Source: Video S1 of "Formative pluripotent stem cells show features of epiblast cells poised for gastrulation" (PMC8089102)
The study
The authors grow mouse embryonic stem cells in a 3D gel (Matrigel) with Activin A, bFgf2 and KSR, where they form multicellular colonies the authors call Epiblastoids, as a culture model of the early post-implantation epiblast. They ask what these colonies are like and whether they can be kept in culture.

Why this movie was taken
It follows a live colony when culture is continued past 3 days in the same conditions. The colony was made from ROSA mT/mG mouse embryonic stem cells, which express tdTomato (a membrane-targeted red fluorescent protein), so the fluorescence outlines the cells. Three panels show the same field: left, tdTomato fluorescence (shown in orange); middle, transmitted light; right, the two overlaid, with fluorescence in red. Confocal time-lapse. The printed clock runs from 0 to about 20 h over 41 frames, so about 30 min per frame (the paper states a recording every 15 min for 24 h). Time 0 is after 3 days of culture. Scale bar 50 µm.

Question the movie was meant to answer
What happens, if anything, to the shape and organisation of the colony and to the position of its cells as culture continues beyond day 3, and when?

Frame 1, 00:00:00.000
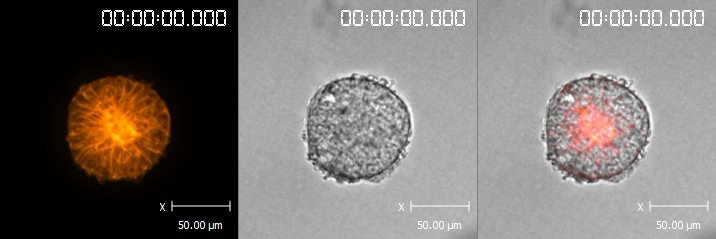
The colony is a ball of mouse pluripotent cells organised as a polarised epithelium, much like the epiblast just after implantation. In such epithelia, contact with basement-membrane proteins (laminin and collagen IV, which Matrigel supplies) signals through integrins to set the basal side. The apical side forms at the opposite, inner end, where tight junctions and E-cadherin adhesion seal the cells around a shared centre that can open into a lumen. Activin A and FGF2 sustain a primed, epiblast-like state, but the same pathways also support mesendoderm formation and, in the embryo, gastrulation. Prolonged culture therefore tests whether this architecture lasts or whether cells lose polarity, move or leave.

At day 3 the epithelium is intact. Membrane tdTomato outlines elongated, wedge-shaped cells that run radially from the gel-facing surface toward the middle, as in a rosette. The dense central signal probably marks the crowded, narrow apical ends, though tdTomato labels all membrane and is not a polarity marker. Small dark gaps there could be lumen, but no wide cavity is open. The colony is nearly round, about 85 µm across, with a mostly smooth basal boundary and no obvious axis. The few small round bodies on its surface are probably blebs or dying, extruded cells rather than migrating ones.

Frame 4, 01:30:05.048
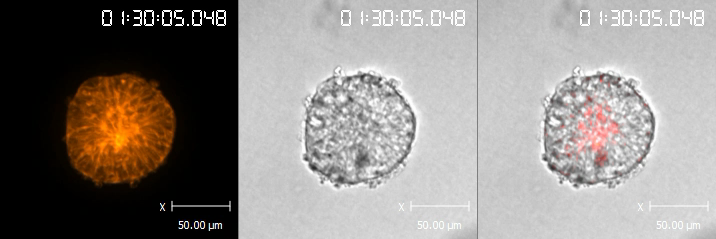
The colony stays a single polarised epithelium for this first hour and a half. Its cells still run radially from the gel-facing surface to a shared centre, and none invades the gel, so adhesion and apical-basal order are holding. The apical centre is less stable. At 30 minutes small dark gaps lie within a ring of dense membrane. By 90 minutes the gaps are less distinct and the dense tdTomato signal is looser and more spread out. The gaps could be small lumens being remodelled, or rounded cell bodies among the crowded apical ends, since the pseudostratified mouse epiblast divides near its apical surface (PMC3704669). I cannot confirm a division here, and a small focus shift could also blur the centre.

One pole begins to differ at 90 minutes: a dark patch appears in transmitted light beneath its basal surface, and the radial tdTomato outlines there are less regular. Crowded, rounding or dying cells could cause this, as could cells lying outside the focal plane.

The colony widens gradually, by about 7% to roughly 95 µm, bulging slightly on one side. Growth is a plausible cause, though rotation or a change of plane could contribute. Blebs and small bodies still cling to the surface, with no sign of cells migrating out. No lasting axis is established yet.

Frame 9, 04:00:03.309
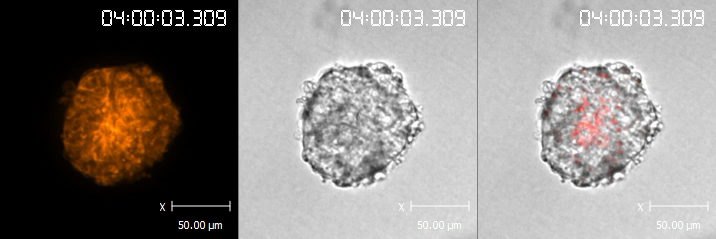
The colony is losing its radial symmetry as epithelial order breaks down regionally. Until 2 h most cells still run radially to a shared centre, but at one pole a dark patch in transmitted light has spread to the basal edge, and bright, membrane-rich granules lie among the tdTomato outlines there. By 2.5 h the cells at this pole look short, rounded and disordered, and by 3 to 4 h this spreads along the adjoining flank. The smooth basal edge there becomes knobbly and pushes out into a blunt point by 4 h. Elongated radial cells survive best on the opposite side. The dense membrane signal at the centre still stands out as strongly against the periphery as at the start, so the apical focus outlasts much of the radial order around it.

Cells in the disordered region are probably loosening junctions and apical-basal polarity. In the gastrulating epiblast, Nodal/Activin, FGF and Wnt drive a comparable local epithelial-to-mesenchymal transition (EMT), but this movie carries no fate marker. The granules could instead be fragments of dying cells, so local death remains possible. A tilt of the colony could contribute, though tilt alone would not easily explain the rougher edge. The colony also enlarges to roughly 100–105 µm, and no cells have clearly migrated into the gel.

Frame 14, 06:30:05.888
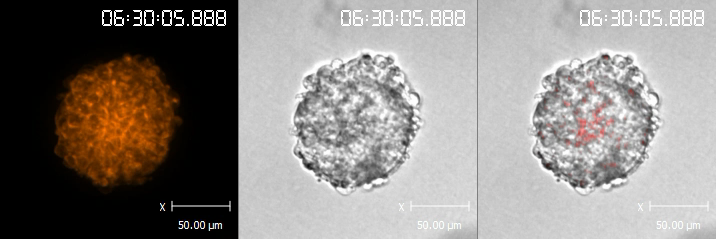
The colony's epithelial order loosens over more of its circumference, and no lasting axis forms. The remaining epithelium is still polarised at 4.5 to 5 h: long cells converge on a compact membrane-rich focus, and at 5 h a small round gap sits there, either a tiny lumen or a rounded cell.

From 5.5 h the convergence weakens and the dense centre begins to fade toward the level of the periphery. By 6.5 h most cells look short and irregular around a diffuse centre. The flank that kept tall cells and a fairly smooth basal edge until 6 h now bulges in one or two places, and a large rounded cell or bleb stands out near the blunt point. The point itself flattens, so it was a transient bulge rather than a stable pole.

Weakening apical junctions and basal matrix attachment, as in EMT, could explain this, but so could stress blebbing, and an off-centre optical plane would exaggerate the lost convergence. Growth is slight, to about 106–110 µm, and no cells clearly disperse into the gel.

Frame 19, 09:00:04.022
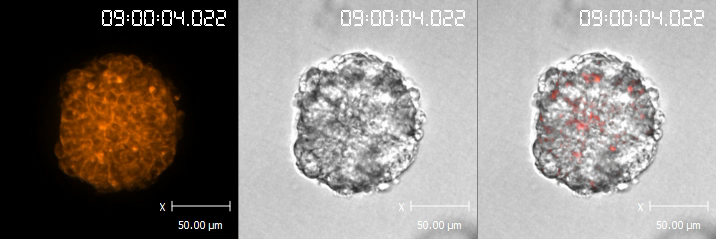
The colony loses its shared apical centre in this interval, although patches of polarised epithelium remain. By 8 h the dense central tdTomato signal, which probably marked crowded apical ends, stands only about 1.4-fold above the periphery, compared with about 1.8-fold in the first hours. At 8.5 h long cells still run inward from a fairly smooth basal edge in one half, while the opposite half contains mostly short, rounded cells. The long cells no longer meet at one centre: they gather toward at least two off-centre points, as if the rosette were breaking into smaller clusters. Loss of apical constriction at the common centre would produce this, though cells rolling into the optical plane could make a patch look newly ordered.

By 9 h closed, polygonal tdTomato outlines replace much of the radial pattern, and the previously smooth flank bulges into a broad lobe beside a shallow notch. Cells there may be shortening and rearranging as apical constriction and basal anchorage weaken, perhaps an early EMT-like step. However, long cells cut crosswise after a roll of the colony would look similar. The lobe argues for some real local reshaping, perhaps from uneven tension or proliferation.

The cells remain tightly packed, so cohesion persists. Width changes little, and rounded surface bodies stay attached, with no clear migration into the gel.

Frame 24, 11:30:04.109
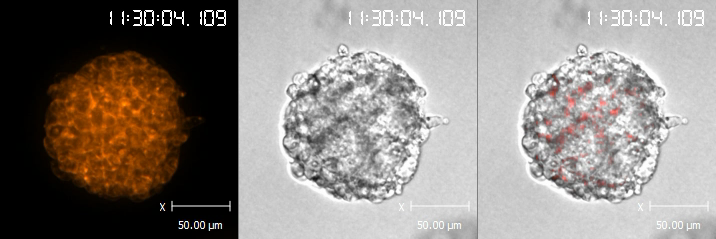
The colony's outer cells are starting to break the smooth boundary with the gel, and one now reaches clearly beyond it. A small spur at 11 h becomes, by 11.5 h, a tapered process about 20 µm long with a rounded tip. Its faint tdTomato signal shows that it is membrane-bound. This is probably a cell gaining actin-driven protrusion and front-rear polarity, as expected early in EMT. It remains attached, so escape is not yet shown, and a blebbing or extruded dying cell could look similar.

The margin also reshapes as groups of cells. At 9.5 to 10 h a block of cells on one flank swells outward and a cleft opens beside it, then by 11 to 11.5 h the cleft closes and the outline becomes rounder. The cells there stay joined as a group, so neither this lobe nor the one seen at 9 h becomes a lasting axis. Around much of the circumference, surface cells now round up and bulge individually, suggesting weaker lateral adhesion or basal anchorage.

Inside, tdTomato outlines mainly short, polygonal cells with no measurable radial alignment and no shared apical focus. Because this persists across the interval, real loss of radial order is more likely than a tilted view alone. In similar mouse epiblast spheroids, crowded cells leave the apical surface and lose polarity while keeping E-cadherin (PMC7616279), which would fit a disordered but cohesive mass. The colony widens from about 111 to 122 µm, from growth, loosening or both.

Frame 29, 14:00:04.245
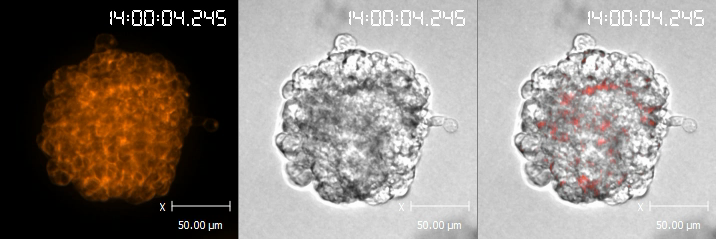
The colony's surface cells are individualising, and one has come free of the epithelium, at least temporarily. The process seen at 11.5 h gives way by 12 h to a rounded, tdTomato-bounded cell about 15 µm wide, which stays separated from the colony by a clear gap through 12.5 h, when its far side lies nearly 30 µm beyond the margin. From 13 h it is elongated again, with a stalk reaching back to the colony edge and a rounded tip at 14 h. This change of shape favours a live, motile cell cycling between rounding and protrusion over a passive bleb. Rounding for mitosis is possible, but I see no clear division. The cell makes little net outward progress, so sustained migration is not shown.

Around most of the circumference, small bulges become large, dome-shaped cells, each with its own membrane outline; one protrudes prominently by 13.5 h. Cortical tension is probably overcoming weakened lateral adhesion, consistent with EMT, though stress-induced rounding remains possible. Inside, cells stay packed and polygonal without a shared apical focus. Width rises modestly, to about 130 µm.

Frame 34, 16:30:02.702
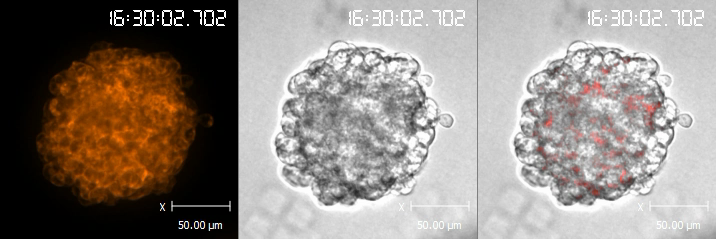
The colony keeps loosening at its surface but holds together, so its outer cells individualise without dispersing. The flank that was still fairly straight at 14 h breaks into separate domes by 16 to 16.5 h, leaving rounded cells around nearly the whole circumference. Weakened lateral adhesion and basal anchorage under cortical tension would explain this, as in partial EMT, though stress rounding remains possible without a fate marker.

The outlying cell keeps changing shape: it is round and apart at 14.5 h, stretched back toward the colony at 15 h, and round again at 15.5 h, when the colony edge points toward it. By 16 to 16.5 h it sits against the edge, so it is shuttling near the colony rather than invading; the expanding margin also helps close the gap. The prominent dome at another pole flattens back among its neighbours, showing that protrusion is reversible.

Inside, tdTomato still outlines packed, short cells, with no restored apical focus or clear lumen. The colony is rounder and about 138 µm wide, from growth, loosening or both.

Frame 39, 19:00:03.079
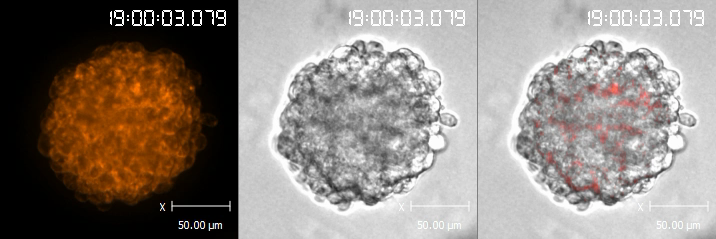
The colony's loosening has levelled off: its surface cells keep rounding and flattening, but they do not disperse. Large domes on one flank become lower and more closely packed from 18 h, and one prominent at 17.5 h no longer stands out by 18 h. By 19 h a dark line, partly matched by tdTomato, runs beneath the surface cells there, perhaps a boundary between a flattened outer layer and the packed core. Lateral adhesion therefore probably persists and can pull cells back, which fits partial, reversible EMT better than complete dissociation, though a focus shift could flatten domes too.

The outlying cell becomes oval by 17 h, stays close to the edge and makes no sustained outward progress. Near it, a small, highly refractile body appears at 18.5 h and enlarges to about 11 µm by 19 h, possibly a bleb or an extruded dying cell, so stress remains a live explanation. Inside, no apical focus or lumen reforms, although the tdTomato outlines are blurrier. Width barely rises, to about 139 µm.

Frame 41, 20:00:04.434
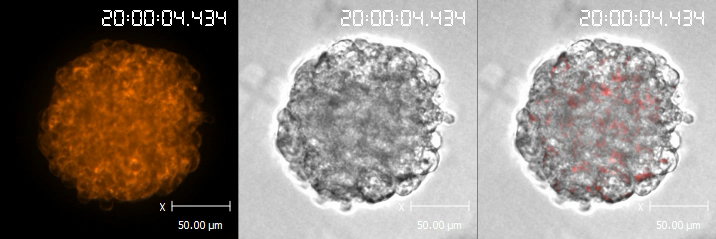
The colony ends the movie as a cohesive but disorganised cell mass, with its epithelial architecture not restored. Width holds near 140 µm and the margin is still remodelling. Domes on one flank flatten into a smoother contour by 20 h, while large rounded profiles stand out on the opposite side. Remaining adhesion probably balances cortical tension, so surface cells round up and settle back without leaving. Inside, tdTomato still shows crowded, short outlines with no apical focus or lumen, although the thick colony blurs its core.

The dark line beneath the surface domes fades on one flank by 19.5 h but persists along part of the adjoining margin to 20 h. With no continuous membrane sheet beside it, it gives no evidence that the surface cells form a separate outer layer.

The refractile body near the outlying cell shrinks to about 8 µm by 19.5 h. The outlying cell rounds up at 19.5 h, then looks smaller beside a cluster of granular bodies at the colony edge by 20 h. It may be retracting or fragmenting as it dies. The loss of radial order fits partial EMT, but without fate or death markers, stress cannot be excluded, and sustained migration into the gel is never shown.

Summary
The colony starts as a polarised epithelium. At 0 h membrane tdTomato outlines long, wedge-shaped cells running from the gel-facing surface to a crowded centre, presumably their apical ends. Basement-membrane proteins acting through integrins are known to organise such rosettes (PMC3991392), while Activin and FGF can support both epiblast identity and mesendoderm entry.

A dark patch appears at one pole at 1.5 h; disorder follows there by 2–2.5 h and reaches the adjoining flank by 4 h. The dense apical centre lasts longer, converging cells are still seen at 4.5–5 h, and the centre fades between about 5 and 8 h. At 8.5 h some long cells remain but gather toward separate points; from 9.5 h there is no radial alignment. Surface cells bulge individually from about 9–11 h, and one extends into the gel, separates at 12–12.5 h, then alternately elongates and rounds near the edge. By 16.5 h domes cover nearly the whole margin. Some later flatten, so rounding is partly reversible. The colony widens from about 90 to 140 µm yet stays cohesive. Weakened polarity and adhesion, as in partial EMT, probably explain this, though stress could contribute.

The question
The movie answers partly. Continued culture does not preserve the day 3 architecture: a smooth, radial epithelium becomes a larger, knobbly mass without a shared apical focus. Comparing 0 and 4 h shows the regional onset, 11:30 the short, packed outlines and first clear outward process, and 16:30 the rounded surface cells. At 20:00 order has not returned.

Cells at the margin shift outward, but only one clearly separates, and it makes no sustained progress and may be dying by 20 h. Extensive migration is not shown. The paper's label for this movie is EMT beyond 3 days. That reading fits the loss of polarity, and related work reports that mouse cells of this type spread from colonies once EMT inhibition is lifted (PMC13325813). This movie alone, one colony in a blurred plane with no fate, polarity or death markers, cannot separate EMT from other differentiation or stress.

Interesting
First, the outlying cell emerges on the same side as the blunt point at 4 h. Early local disorder may mark a weak or differentiating site. Confidence is low, because the colony may roll, and the dark patch and granules could mean local death. Sparse nuclear labelling with a Brachyury reporter, laminin staining and a caspase reporter would test it.

Second, a 1.5-fold wider colony, if roughly spherical, has about 3.6 times the volume, just under two doublings in 20 h. Widening is fastest between about 8.5 and 14 h, as radial order disappears and domes form, so loosening or swelling may add to growth. In mouse epiblast spheroids, proliferation-driven crowding makes cells leave the apical side and settle basally, losing polarity while keeping E-cadherin (PMC7616279). A similar step could precede full EMT here and explain why the mass stays cohesive. 3D nuclear counts, EdU, E-cadherin staining and brief cell-cycle inhibition would test this.

Third, the rosette loses its focus without opening a wide lumen, although epiblast rosettes normally form one. Apical polarity may fail before a cavity expands. Confidence is moderate to low, since small or out-of-plane cavities could be missed. In another 3D Matrigel study, Activin and FGF alone kept epithelial integrity for up to 5 days, and adding a Wnt inhibitor preserved it for longer (PMC7616279). Podocalyxin, ZO-1 and E-cadherin imaging in 3D, with Wnt or Nodal/Activin inhibition, would test whether signalling drives the loss.

